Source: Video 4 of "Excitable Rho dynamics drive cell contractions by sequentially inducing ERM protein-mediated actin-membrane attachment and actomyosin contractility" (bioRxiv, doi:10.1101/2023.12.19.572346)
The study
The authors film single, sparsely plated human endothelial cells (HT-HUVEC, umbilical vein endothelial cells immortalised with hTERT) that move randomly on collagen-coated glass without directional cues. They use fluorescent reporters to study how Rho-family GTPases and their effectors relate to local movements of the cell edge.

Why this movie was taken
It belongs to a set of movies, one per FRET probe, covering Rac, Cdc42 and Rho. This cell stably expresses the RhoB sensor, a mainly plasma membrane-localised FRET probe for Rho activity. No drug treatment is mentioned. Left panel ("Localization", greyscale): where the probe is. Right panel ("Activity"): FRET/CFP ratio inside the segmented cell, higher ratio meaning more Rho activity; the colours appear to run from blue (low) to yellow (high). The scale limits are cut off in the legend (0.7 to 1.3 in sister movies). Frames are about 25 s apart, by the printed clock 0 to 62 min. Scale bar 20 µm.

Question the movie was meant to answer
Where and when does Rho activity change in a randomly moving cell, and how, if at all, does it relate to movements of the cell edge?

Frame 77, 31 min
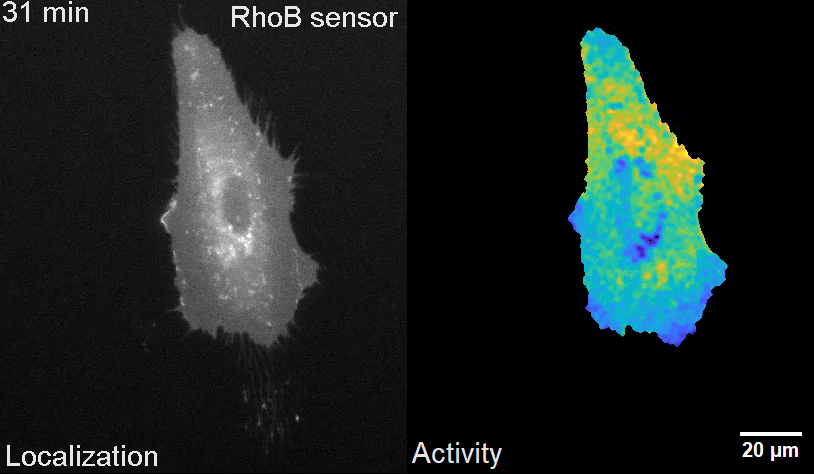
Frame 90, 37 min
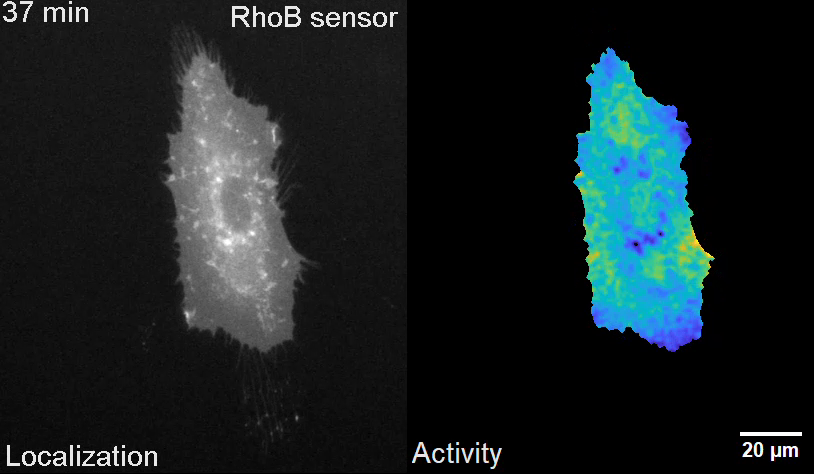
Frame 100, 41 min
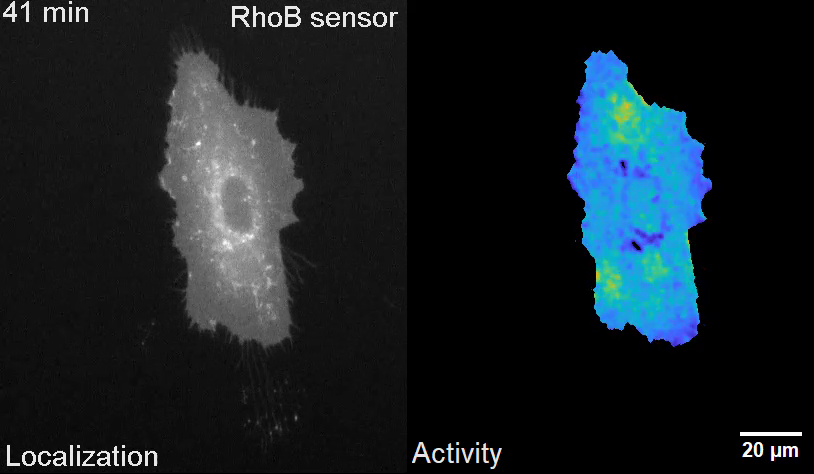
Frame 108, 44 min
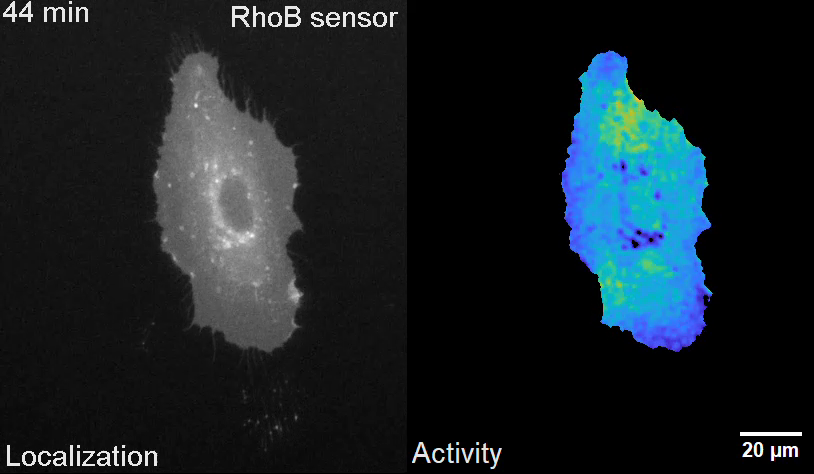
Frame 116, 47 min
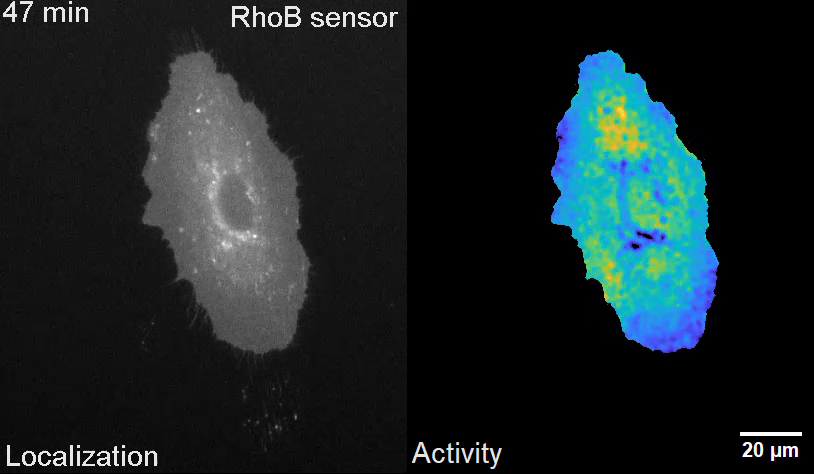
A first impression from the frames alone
Active Rho zones travel along the cell edge at about 6-7 µm/min, and a protruding zone follows the first along the same path. Seen: on one flank, high Rho moves past the nucleus toward the collapsed former rear at about 26-39 min. A low-Rho protruding zone then follows along that flank at about 36-45 min at a similar speed. On the opposite flank, high Rho travels from the former-rear corner toward the narrowed tip at 47-58 min, straightening the edge as it passes. Established: travelling Rho and actin waves occur in other cells, and protrusion waves run along spreading edges. Inference: a contraction wave with a protrusive wake suggests an excitable edge in which each patch passes through Rho-on, Rho-off and Rac-on states. A border relay through tension or adhesion would look similar.

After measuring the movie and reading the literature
Contraction signal sweeps along both cell flanks
In one crawling blood-vessel cell, zones of the contraction signal Rho sweep along each long side at about 6-8 µm per minute while the edge pulls in, and on one side an outward bulge later follows the same path; the authors already describe such waves and plot what is evidently this very cell.

What cannot be settled comes first. Whether Rho carries these waves, and whether Rac is on behind them, needs perturbation or two-sensor films that do not exist for this cell. The one causal hint that could be measured, which signal rises first, is split: on the left flank retraction reaches half-rise before Rho in 22 of 22 rows, on the right Rho is first in 12 of 22.

What is seen is firm. Kymographs of both flanks show sloped bands. On the right the Rho maximum passes the nucleus toward the collapsed rear at 7.1 µm/min (6.2-8.2) with retraction at 6.1; a low-Rho protrusion follows the same way at 4.7 (4.2-5.9), mostly about six minutes later. On the left the Rho maximum later runs toward the narrowed tip at 6.1 µm/min, again with retraction. So 2 of 2 flanks carry a Rho/retraction zone and 1 of 2 a clear trailing protrusion. Against non-travelling surrogates, retraction is never matched (0 of 100), protrusion gives p=0.01, activity only 0.05. Shifting the windows changes little. Intensity, saturation and opposite directions argue against an artefact.

Across Rho movies, travel beats surrogates in 2 of 4 cells: this one and Video 9, where the zone circles the periphery at 7.2-7.5 µm/min. Video 8 (p=0.36) and the DORA-RhoA cell's activity (p=0.15) do not pass. Protrusion follows Rho at one place in 3 of 4, but not in Video 9, where protrusion comes first. The 'wake' is thus best read as the next phase of the local protrusion-retraction cycle, not a fixed companion of the wave.

The authors' excitable Rho is still the leading account (about 50%), with a mechanical relay close behind (about 40%). The first reader's Rho-on, Rho-off, Rac-on sequence is untested in its last step.

Novelty is low. The paper and its published version state that propagating waves of Rho activity and edge retraction occur, Supplementary Fig. 2 shows a similar band, and Fig. 2c(ii) plots what is evidently this cell, with the diagonals visible (against). The residue is the speed and one trailing protrusion zone on one flank of one cell; its growing delay is not robust. Perimeter kymographs from the authors' 36 RhoB cells could test it.

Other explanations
1. Mechanical relay: detachment or tension passes retraction along and Rho follows. About 40%. For: left-flank retraction leads Rho in 22 of 22 rows; the right indentation spreads as an arc between anchored points. Against: right flank leans the other way (12 of 22), and the paper's 23-event average has Rho rising before retraction onset. Half-rise times depend on smoothing and on retraction already under way, so this does not settle it.
2. Independent local switching that happens to line up. About 7%. For: activity p=0.05; rows not independent; windows chosen by eye; |r|>0.7 slopes occur among large Rho events in every Rho movie, including Video 8 that fails the surrogate test (6 of 9 in both this cell and Video 8), so a slope alone proves little. Against: 1-2% surrogate rate per window, several concordant bands, retraction 0 of 100.
3. Imaging or geometry artefact. Under 3%. Against: no matching intensity bands, row and perimeter kymographs agree, RhoB is the least biased of the three probes (Supplementary Fig. 1).
4. Wake as plain rebound of a retracted edge, no wave needed. Compatible with 1 and the main account; Video 8 rebounds without detectable travel.

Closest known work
Nearest: PMC11378911 (opened in passages), the published version of the source: same cells and probe, propagating waves of Rho and edge retraction, excitable reading. Left over: the speed and one trailing protrusion zone.
PMC7380942 (opened in passages), 2020: RhoA/Rac1 waves in MDA-MB-231 cells with an excitable model; the wave goes front to rear through the cell body, not as a retraction zone along a flank.
PMC10724141 (opened in passages), 2023: Rac in protrusion then Rho in retraction; local cycle, no lateral wave in the passages.
PMC8942371 (opened in passages), 2022: RhoA-GTP before retraction, Rac1-GTP before protrusion; same local order, lateral travel not found.
PMC3305346 (abstract only): curvature waves along the sides of Dictyostelium, about 35 µm/min.
PMC3542403 (review cited by the source; not available).

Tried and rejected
Duplicate frames, saturation, probe intensity and edge rim as causes: rejected. Left-flank protrusion before the wave as a travelling zone: no slope. A protrusive wake in every Rho cell: fails in Video 9. Rho leading retraction on both flanks: fails on the left, 0 of 22 rows. Event scan for wakes not used as evidence: its 3-12 min search window makes protrusion times follow Rho by construction, and some Video 9 events are counted twice across the map edge. First scale bar for Videos 8 and 9 was wrong; corrected in a check. Centroid timing mixed in outlying end rows, so peak times with robust fits were used.

